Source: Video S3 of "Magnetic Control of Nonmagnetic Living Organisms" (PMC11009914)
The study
The authors suspend living, nonmagnetic organisms, mainly the nematode Caenorhabditis elegans, in a dilute water-based dispersion of magnetic iron oxide (Fe3O4) nanoparticles, about 0.5% by volume. They apply uniform or gradient magnetic fields and test what these do to the organisms' orientation and position.

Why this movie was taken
It belongs to the experiments with gradient fields from small permanent magnets. Wild-type (N2) worms in a droplet of the nanoparticle dispersion are filmed with a square array of disk-shaped neodymium magnets (1.5 mm diameter in the paper), which can be put in place or taken away. The worms' developmental stage is not stated. The view is a single greyscale panel without fluorescent markers; worms appear as thin dark lines. The movie opens with a title card. Playback is labelled 25 times real time; no clock is visible in the frames supplied. Scale bar 1 mm.

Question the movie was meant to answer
Does the magnet array affect where the worms are in the droplet, and does their distribution change over time?

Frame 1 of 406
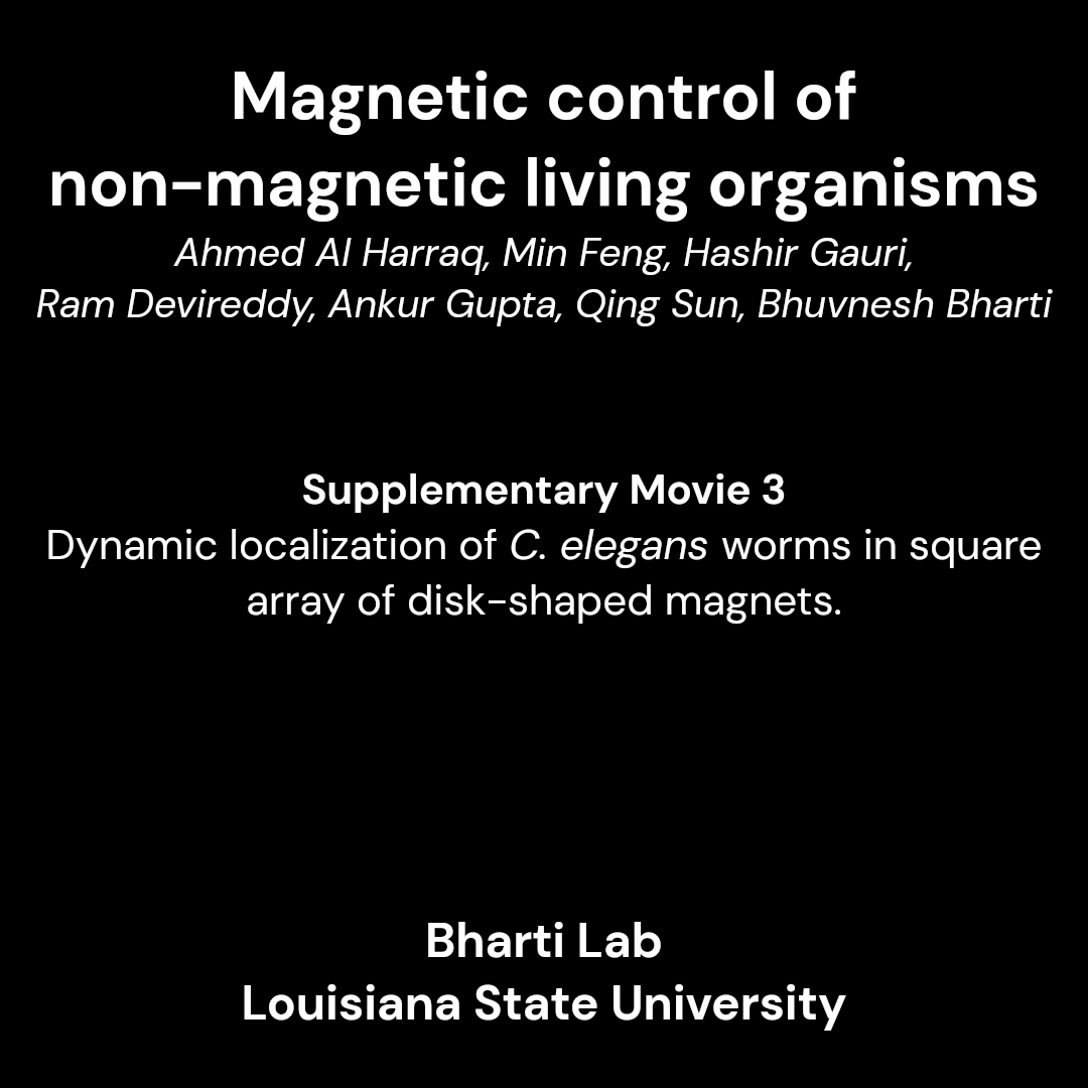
The system is a population of wild-type C. elegans in a magnetic fluid. Each worm is a flexible tube: body-wall muscles pull against a pressurised interior and an elastic cuticle, and motor neurons contract the dorsal and ventral sides alternately. In water, adults are known to thrash at roughly two cycles per second, so undisturbed swimmers should wander and spread. At 25 times real time, single strokes will probably be blurred or skipped, leaving mainly net displacement to read.

The worm's tissue is essentially nonmagnetic, but the iron oxide suspension around it magnetises. Each body therefore acts as a "magnetic hole": the fluid is drawn toward strong field, and the displaced worm should be pushed toward weak field, as known for nonmagnetic particles and cells in such fluids (PMC6915689). The force scales with body volume, so a worm should feel it far more than a single nanoparticle, although nanoparticles too are drawn toward strong field. The experiment tests whether this passive push can outcompete muscle-driven swimming, and whether worms disperse again if the magnets are removed. Active magnetic sensing has been reported in C. elegans, but a close replication found no directional preference (PMC9985618); it remains an alternative, as do crowding and fluid flow.

The worms' present state is unknown, since this frame is only the title card. Its phrase "dynamic localization" is the authors' description, not yet evidence of where worms go.

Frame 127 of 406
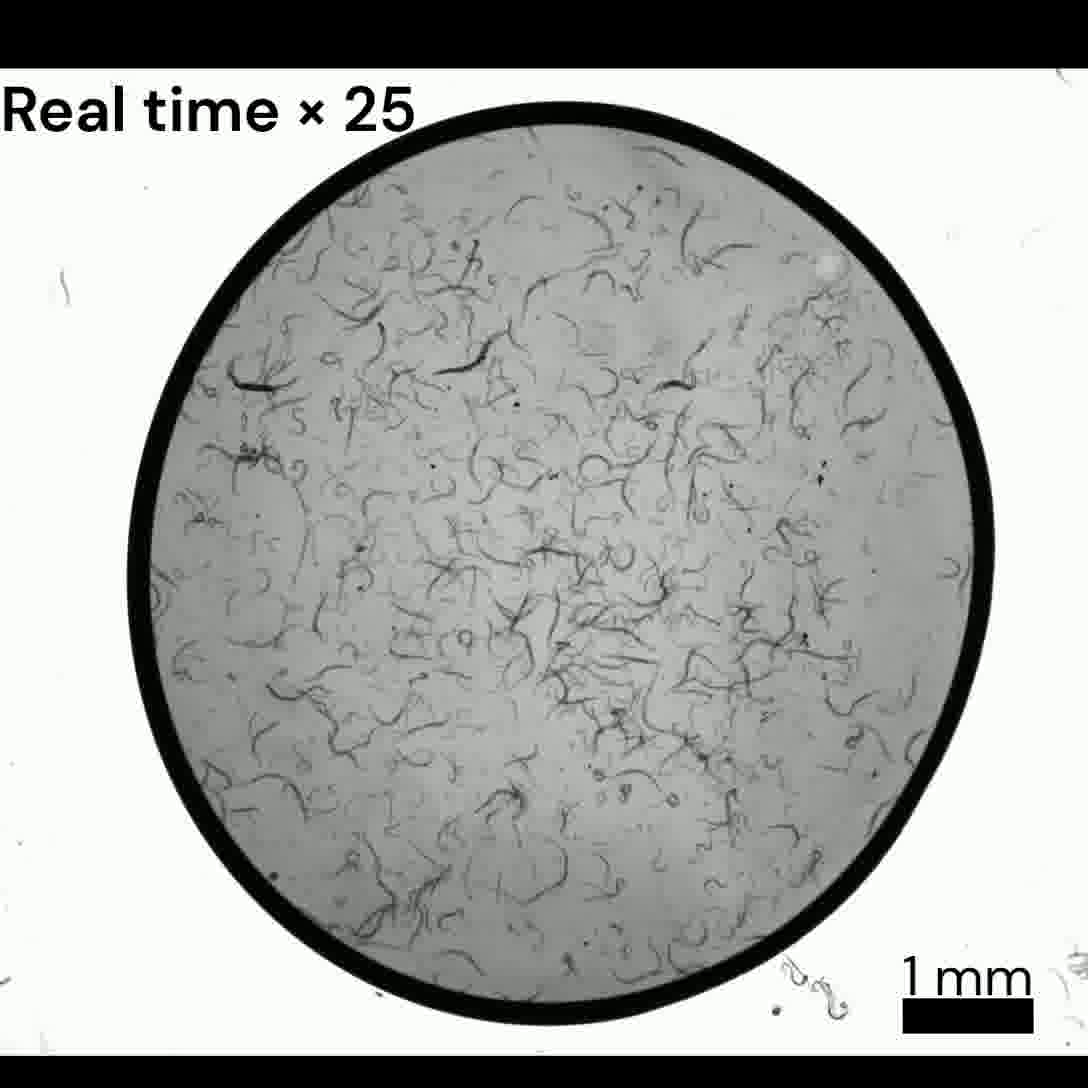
The worms are spread through nearly the whole droplet, which is what a freely mixed population would look like before any force sorts it. They are somewhat denser around the centre, with small tangles elsewhere, but leave no regular array of clearings. No magnet disks are visible, and opaque 1.5 mm disks should stand out in a droplet about 6.5 mm across, so this is probably the field-free baseline.

Many bodies hold C- or S-shaped bends with no shared orientation, consistent with each worm's motor circuit setting its own posture. A single live view cannot show how vigorously they swim.

Most worms look about 0.3–0.6 mm long, with a few thicker, darker ones, suggesting mainly larvae of mixed stages; the adult stroke rate I quoted may therefore not apply. Size should matter: magnetic push scales with volume but drag roughly with length, so thicker worms should drift faster once a gradient is applied.

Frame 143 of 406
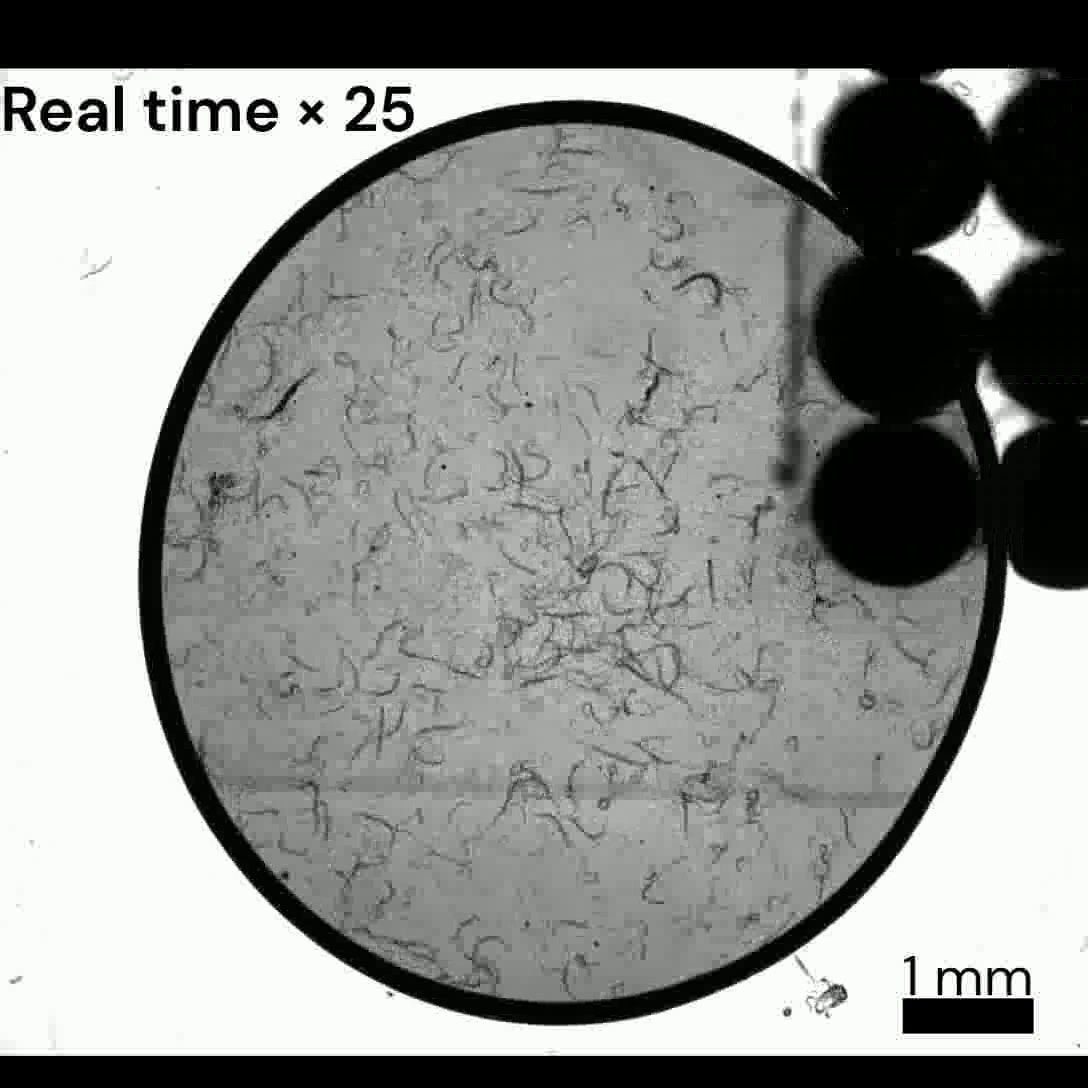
The worms spend almost all of this interval swimming without magnets, and their own muscles keep stirring the population. One thick worm travels nearly 2 mm, more than a magnet's width, while bending into changing arcs. Two other thick worms flex and turn with little net travel. Such different behaviour among neighbours argues against a shared fluid current carrying them and supports self-propulsion. If playback is 25–30 frames per second, the traveller covers roughly 0.1 mm/s, a plausible swimming speed.

The worms stay denser near the middle before any magnet arrives, so that clustering is not magnetic; a deeper droplet centre or mutual entanglement could explain it.

The array then slides over one side of the droplet, which confirms the earlier period as the field-free baseline. The nanoparticles should magnetise almost at once, but worms must drift through viscous fluid. No sorting is visible yet, and the opaque disks hide any worms in line with them.

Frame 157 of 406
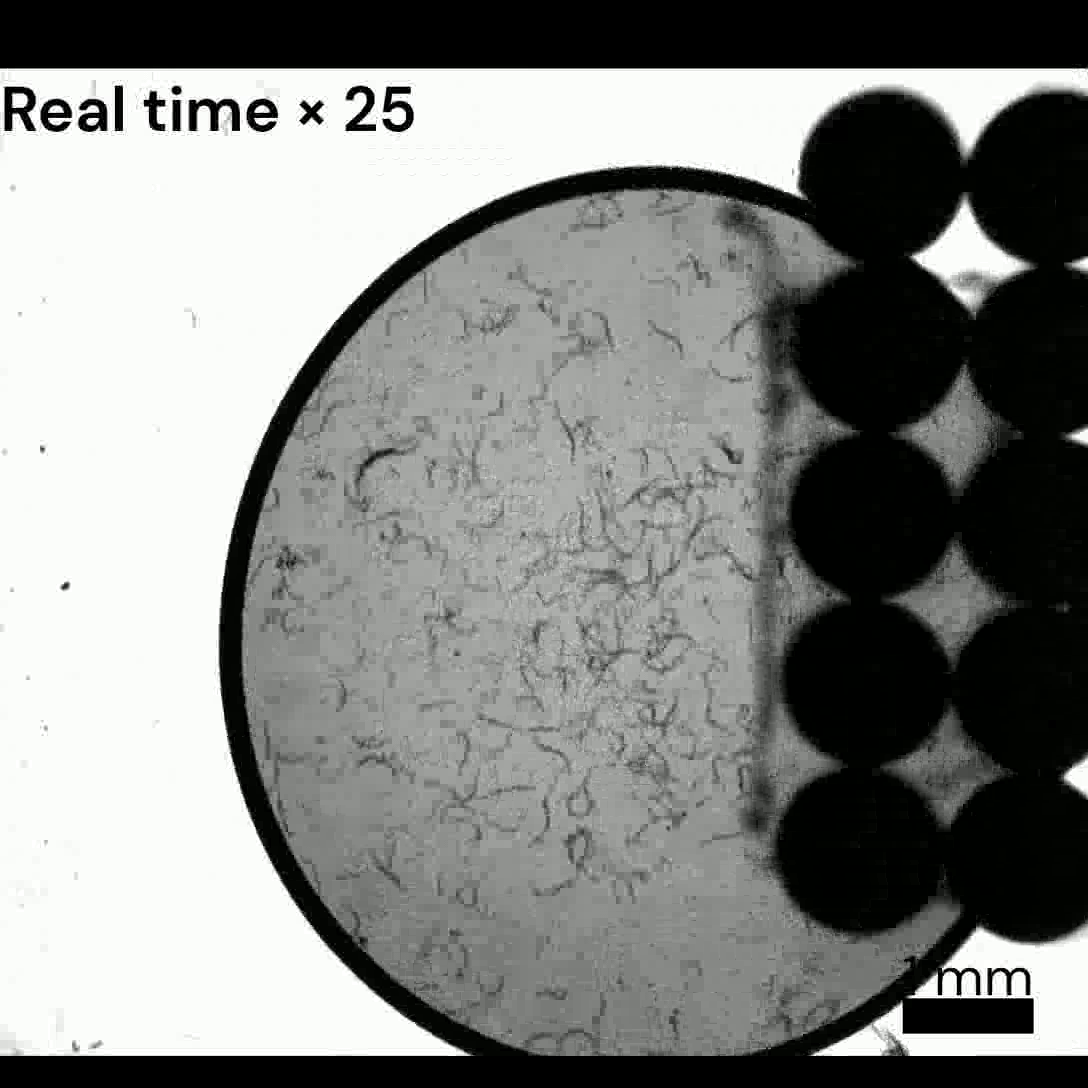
The worms retreat as the array slides in, the first sorting in this movie. In about 8–10 s (at 25–30 frames per second), the densest part of the central crowd moves roughly 0.4 mm away from the magnets, and the fluid between crowd and array thins to about half its earlier worm coverage. Worms below the array's leading corner gather into a dense string along the crowd's lower margin, and this string then shifts inward. That fits worms pushed out of strong field. A swimmer could cover a millimetre in this time, but undirected swimming would not move so many neighbours the same way; active avoidance or fluid pushed ahead of the field could.

Far from the magnets, a thick worm bends from nearly straight into a hook without leaving its place near the edge, so its muscles still work and no flow sweeps the whole droplet. Late in the interval the droplet slides about 0.6 mm further under the array, which is not migration. The gaps between disks show few clear worms, too few to say where they settle. The dark strip was already beside the array outside the droplet, so it belongs to the holder.

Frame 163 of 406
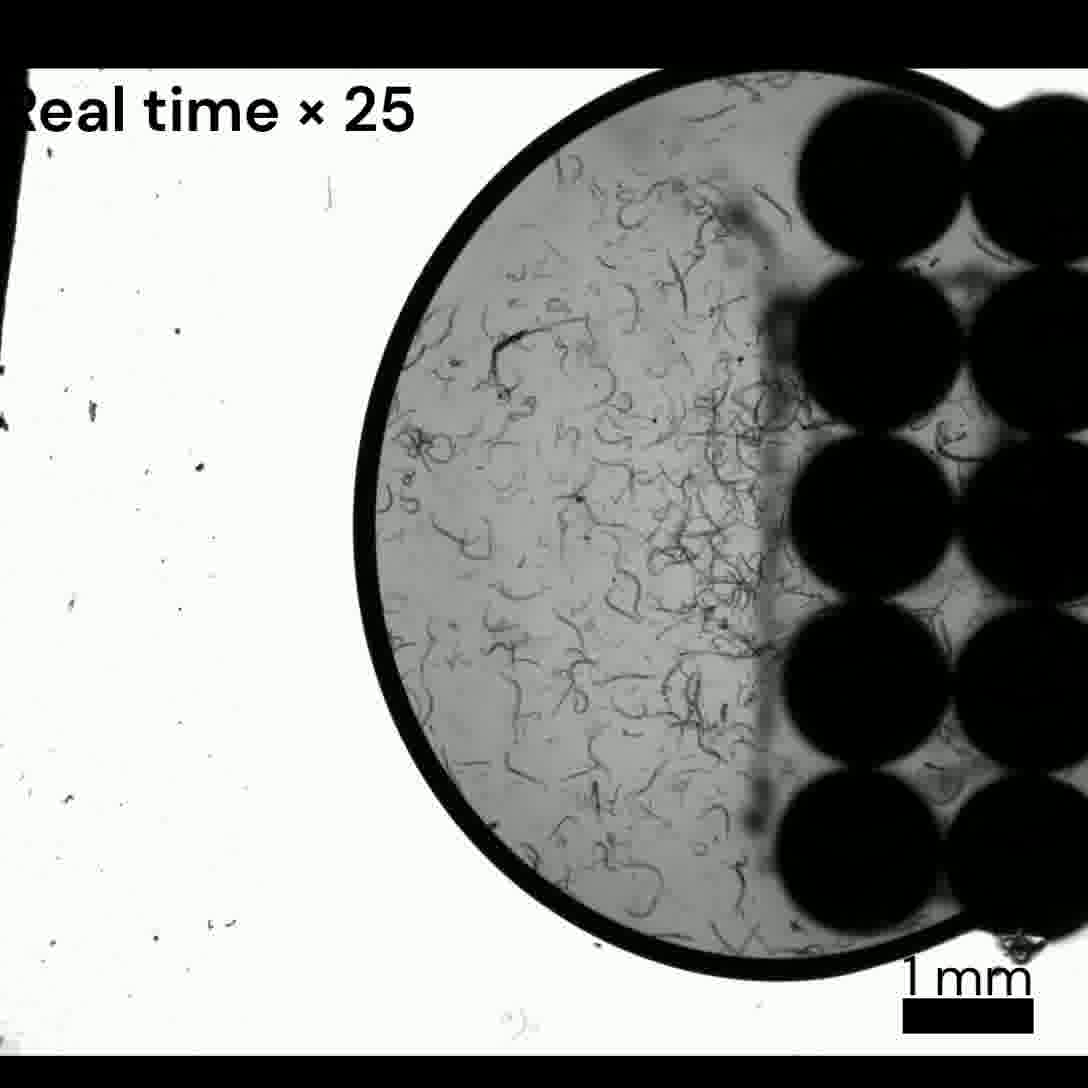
The worms are carried under the array faster than the field could sort them. The droplet shifts about a millimetre relative to the magnets, mostly in one abrupt step, within an interval of only 5–6 s at 25–30 frames per second. The central crowd now lies against the array's front, so the strip it had just vacated is overrun. The edge tangle and the thick worm nearby keep nearly their former places within the droplet, so this is bulk transport rather than attraction or swimming. The thick worm also changes from an arc to a sharper hook, showing that it still bends.

Worms now show clearly in the lower droplet, so the sparse look there was partly thin bodies lost to compression; the earlier retreat of the crowd itself was seen in its thick, well-resolved part and still stands. Several worms also appear in the gaps between disks, including one curled, darker body. Those gaps could be weaker-field pockets, but worms simply brought there would look the same.

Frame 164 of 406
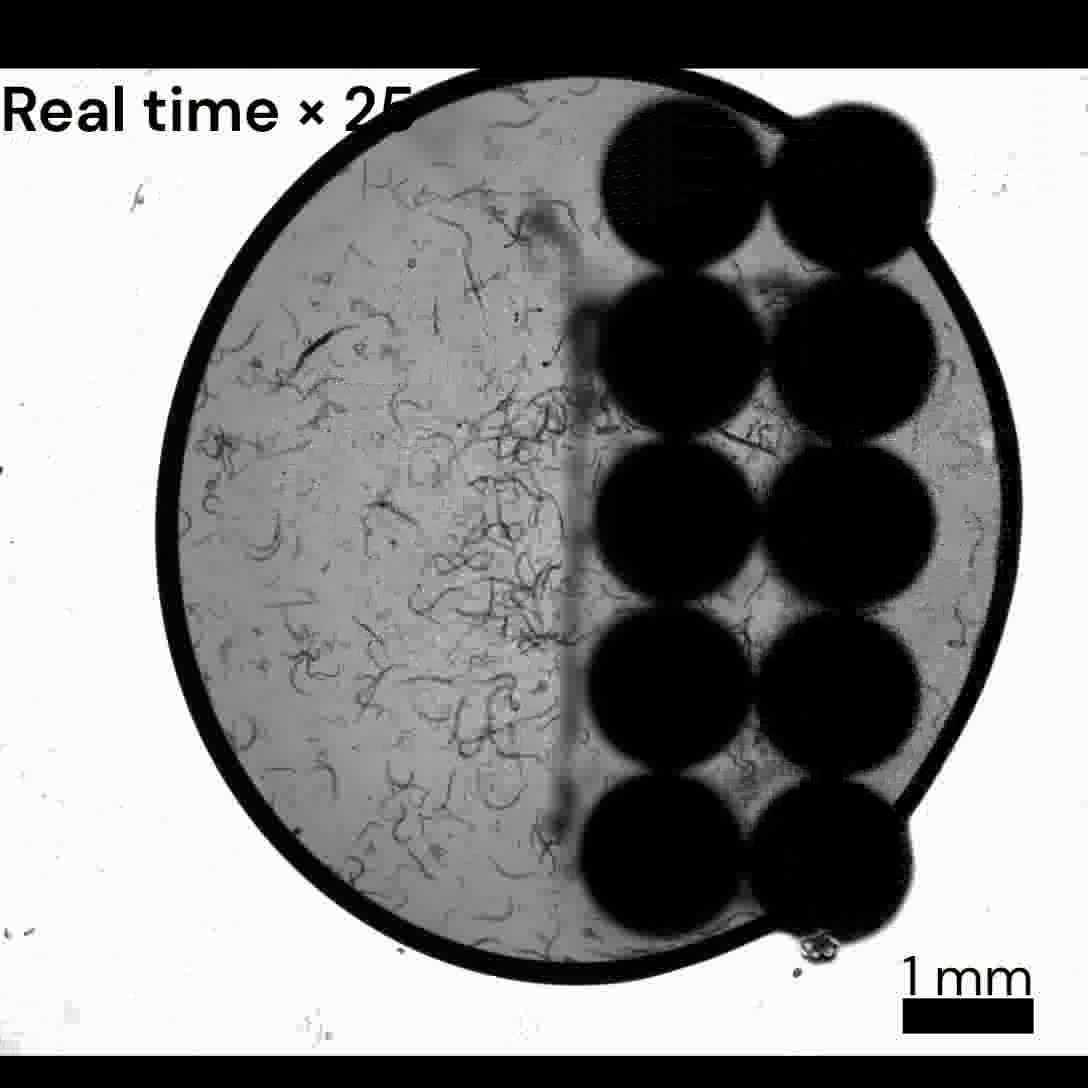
The worms keep their places in the droplet while their bodies go on bending, so this step adds no magnetic sorting. The droplet and magnet array shift together by about 1.5 mm in a single frame, only one or two seconds of real time if playback is 25–30 frames per second, so this is probably the stage or camera being re-centred. Relative to the droplet, the central crowd, the edge tangle and the curled worm in a gap between disks all stay close to where they were.

The thick worm relaxes from a sharp hook into a shallow arc. Many frames are repeats, so its muscles reshape the body within a second or two, whereas magnetic drift against viscous drag should take longer to show.

The far side of the droplet now comes into view, and several thin worms lie between the disks and the rim. With worms pressed against the array, in its gaps and beyond it, the population has just been overrun and is not yet sorted around the individual disks, although the disks still hide those in line with them.

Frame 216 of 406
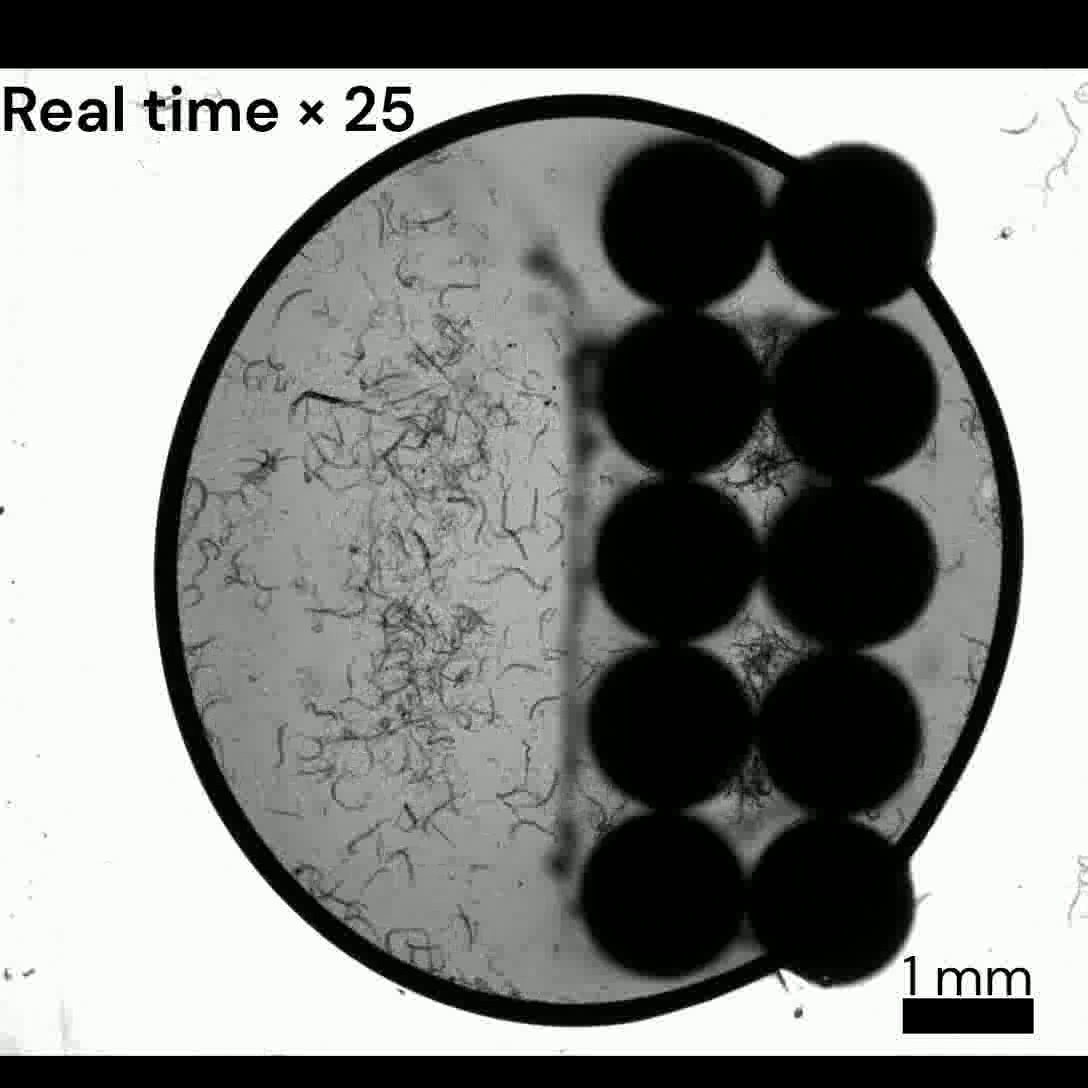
The worms are now being sorted by the array, and the pattern fits the magnetic-hole push. Within the first 7–9 s (at 25–30 frames per second), worms start gathering in the gaps between disks, and they become compact, persistent tangles whose bodies keep changing shape. They were probably driven out from under the disks, where the field should be strongest, into weak-field pockets; entanglement may help hold them there.

The central crowd meanwhile retreats from the array's front by about 0.8 mm, forming a loose band roughly parallel to it. Most of this happens early and then slows, as expected if the force falls steeply with distance. Beyond the array, the remaining worms lie mostly near the rim.

The thick worm keeps bending but holds its place, which argues against flow sweeping the whole droplet. It does not yet test my size prediction, since it is far from the magnets. Some stragglers remain near the array, so the sorting is incomplete, and active avoidance is not excluded.

